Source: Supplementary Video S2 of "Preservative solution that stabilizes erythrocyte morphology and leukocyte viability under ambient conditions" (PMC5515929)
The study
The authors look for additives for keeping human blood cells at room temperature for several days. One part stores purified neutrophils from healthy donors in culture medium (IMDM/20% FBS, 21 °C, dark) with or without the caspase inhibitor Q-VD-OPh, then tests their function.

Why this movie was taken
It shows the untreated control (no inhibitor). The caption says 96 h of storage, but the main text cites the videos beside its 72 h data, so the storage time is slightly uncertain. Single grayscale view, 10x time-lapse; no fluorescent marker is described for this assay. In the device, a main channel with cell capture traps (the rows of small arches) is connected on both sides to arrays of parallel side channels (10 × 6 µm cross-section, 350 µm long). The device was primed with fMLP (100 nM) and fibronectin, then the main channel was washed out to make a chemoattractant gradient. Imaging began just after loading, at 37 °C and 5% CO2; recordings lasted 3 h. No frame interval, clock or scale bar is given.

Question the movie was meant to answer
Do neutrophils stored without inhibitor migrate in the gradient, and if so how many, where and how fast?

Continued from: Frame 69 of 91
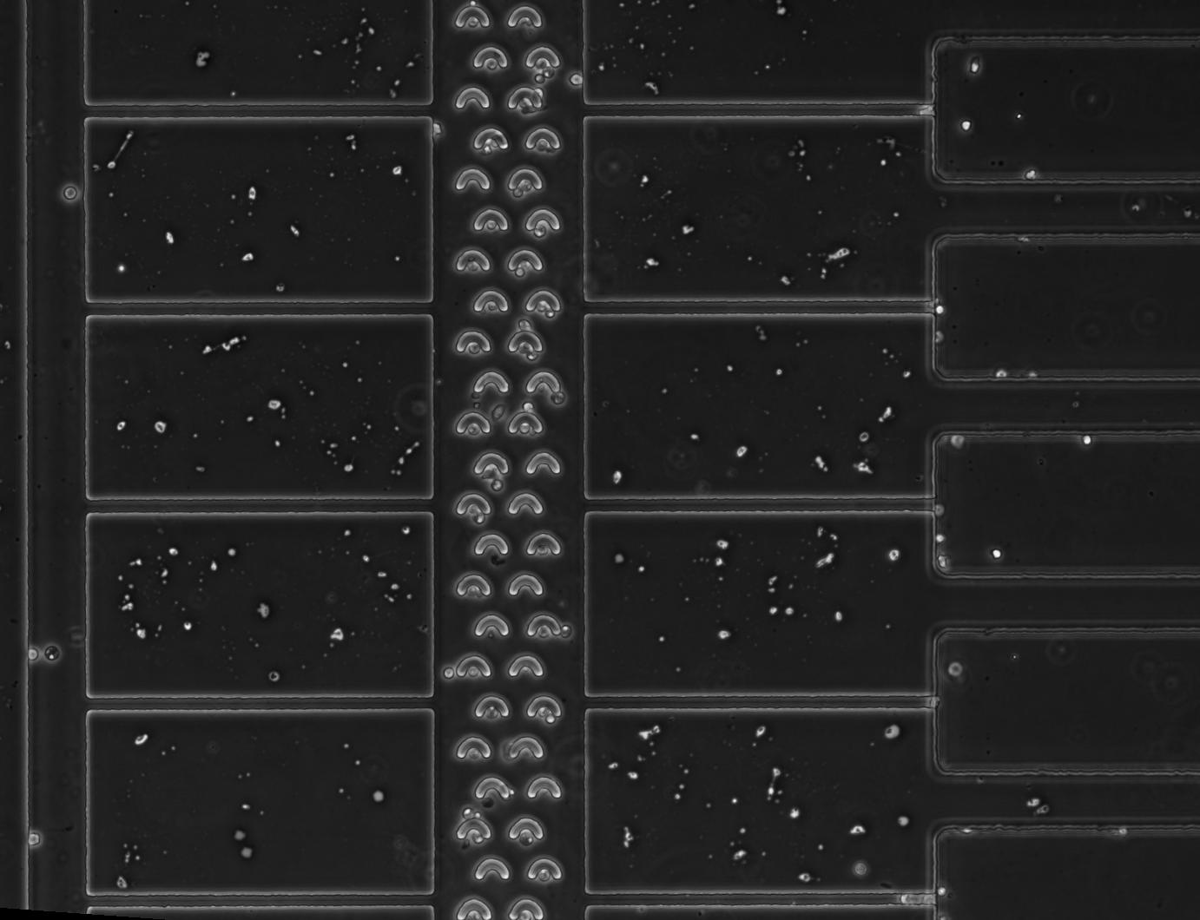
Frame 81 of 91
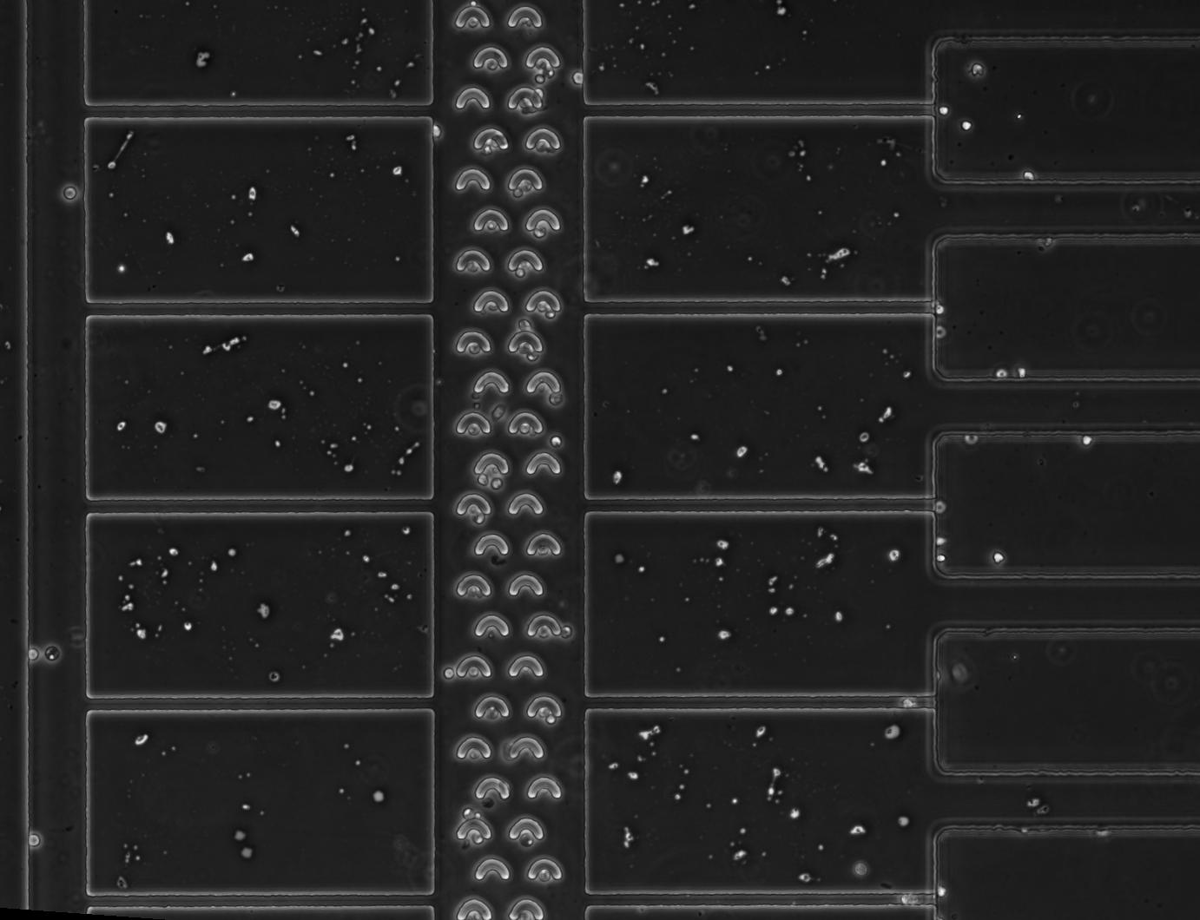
The remaining neutrophils are still motile but no longer agree on a direction, so local probing has replaced directed passage: again no cell makes a full crossing on either side. In the first right channel, the cell that had turned around finally leaves the exit and rounds up beside it. In the fourth, a cell hovers at the exit for most of the interval, then moves back inward by about 15 µm. At the second exit, a cell reaches into the channel end, then withdraws and rounds again. The lowest channel's stalled cell pulls back the extension it had sent toward the exit, shortening by about half while its rear stays in place. Opposite moves in neighbouring channels suggest that fronts form and collapse spontaneously where cells beyond the exits have little gradient to read. Receptor desensitisation remains possible.

Among the traps, one cell probably shifts a few tens of micrometres along the main channel and becomes refractile, without entering a channel. Cells beyond the exits keep alternating between spread and rounded forms, so their adhesion and cortex are still being remodelled. Persistently round trap cells remain unresponsive, but this view cannot tell quiescence from apoptosis.

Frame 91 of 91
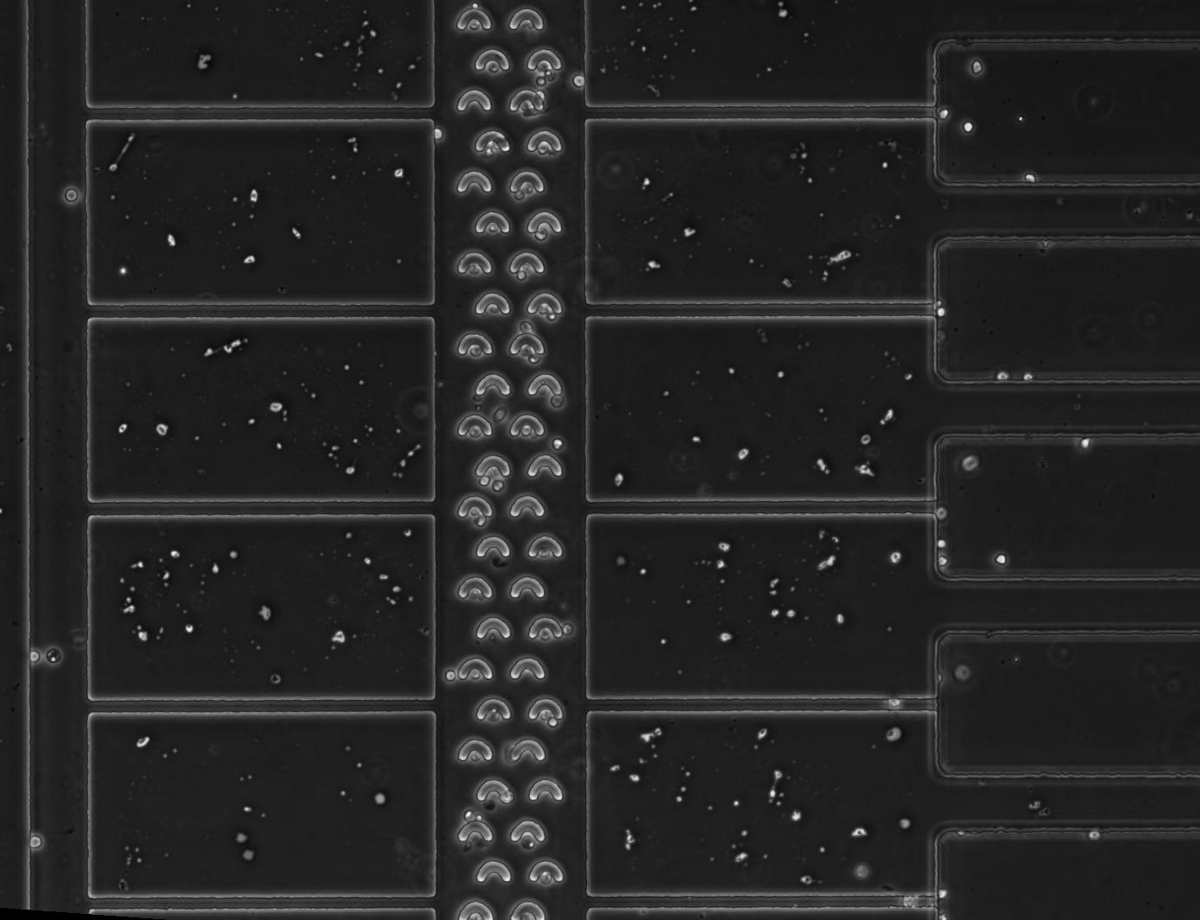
The recording ends with a few surviving neutrophils still remodelling their cytoskeletons but no longer migrating as a directed population: once more, no cell crosses a channel on either side. In the fourth right channel, one cell keeps creeping inward, covering about 15 µm in roughly 20 min (assuming 2 min per frame), more than tenfold slower than the earlier crossings. Its polarity persists, so its weak drive probably reflects poor guidance or failing adhesion and contraction. Beyond the third exit, a cell leaves the wall, spreads, rounds up and flattens again. The lowest channel's stalled cell stays in place and becomes shorter, rounder and granular, perhaps a failing cell. Cells in the traps and left outer space hardly move.

Overall, storage without caspase inhibition left a fraction of cells able to cross channels, mostly outward on the right and in the first 100 min, at about 15–40 µm/min. Those speeds describe only the cells that moved. Round trap cells never committed, perhaps through apoptosis, quiescence or lost fMLP responsiveness. In the companion recording of inhibitor-treated cells, more cells accumulate beyond the exits and some still cross at this stage, which fits caspases limiting the responsive fraction, but the loaded numbers differ and death markers would be needed.

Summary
Human neutrophils sense fMLP through G-protein-coupled receptors that bias actin assembly to one front and myosin contraction to the rear. Confinement in a channel probably stabilises that polarity. After several days of storage without inhibitor, some cells kept this machinery. Times assume 91 frames span 3 h, about 2 min each. By 10 min about seven cells were in the side channels, moving outward on both sides. From about 20 to 100 min successive cells crossed outward on the right and left the far ends. On the left, two cells left outward in the first 30 min; from about 35 min one cell turned back and others crossed inward, until about 90 min. Recruitment nearly stopped between 90 and 100 min, and no full crossing was seen from then to the end. Cells near the right exits continued to creep, turn, spread and round up, while trap cells became increasingly still. The responsive cells had probably been used up, although receptor desensitisation or a weakened gradient could contribute. Many round trap cells never entered, perhaps because they were apoptotic, quiescent or unresponsive to fMLP.

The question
Yes, some of these neutrophils migrate. I estimate about 25 outward passages, all but two on the right and all within the first 100 min, plus five inward ones on the left. Crossing cells moved at about 15–40 µm/min, depending on the assumed frame interval and on scaling to the 350 µm channel length; late cells crept at 1–10 µm/min. Frames 6–33 show outward crossing best, frames 19–45 the inward traffic, and frames 57–91 its end. The movie answers this partly: migration and location are clear, but the responsive fraction, exact count and gradient are not. In the companion recording of inhibitor-treated cells, roughly twice as many cells collect beyond the right exits and crossings continue to the end. That fits a larger responsive fraction, but more cells also seem to be present at its start, and each condition is one field. Storage time (72 or 96 h) remains uncertain. In ordinary culture the few unprotected cells left at 72 h did not move (PMC11706505), so cool storage probably preserved these.

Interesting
First, crossing speed rose, from about 15 µm/min in the first 10 min to 30–40 µm/min by 80–100 min, and one early cell nearly doubled its speed within its own channel. Cells may regain actin and myosin activity as they warm from 21 to 37 °C, or fMLP may prime them. Faster cells may also simply enter later. I am fairly confident of the rise, not the cause; prewarming cells and tracking all of them with a recorded clock would test it.

Second, left-hand traffic switched from outward to inward at about 35 min, and the inhibitor-treated companion shows a similar left-side reversal, so this probably reflects the device rather than storage damage. The left gradient may fade or reverse, or a slow flow may help, since small round bodies drifted inward too. I am confident of the movements, not the cause; a fluorescent tracer of similar size to fMLP, inert beads and a uniform-fMLP control would separate these.

Third, cells beyond the exits rounded, then spread again, so a refractile round shape does not by itself mean death. I am fairly confident of this reversibility. Live annexin V and caspase-3/7 reporters, with fresh fMLP added late, would separate dying, quiescent and desensitised cells.

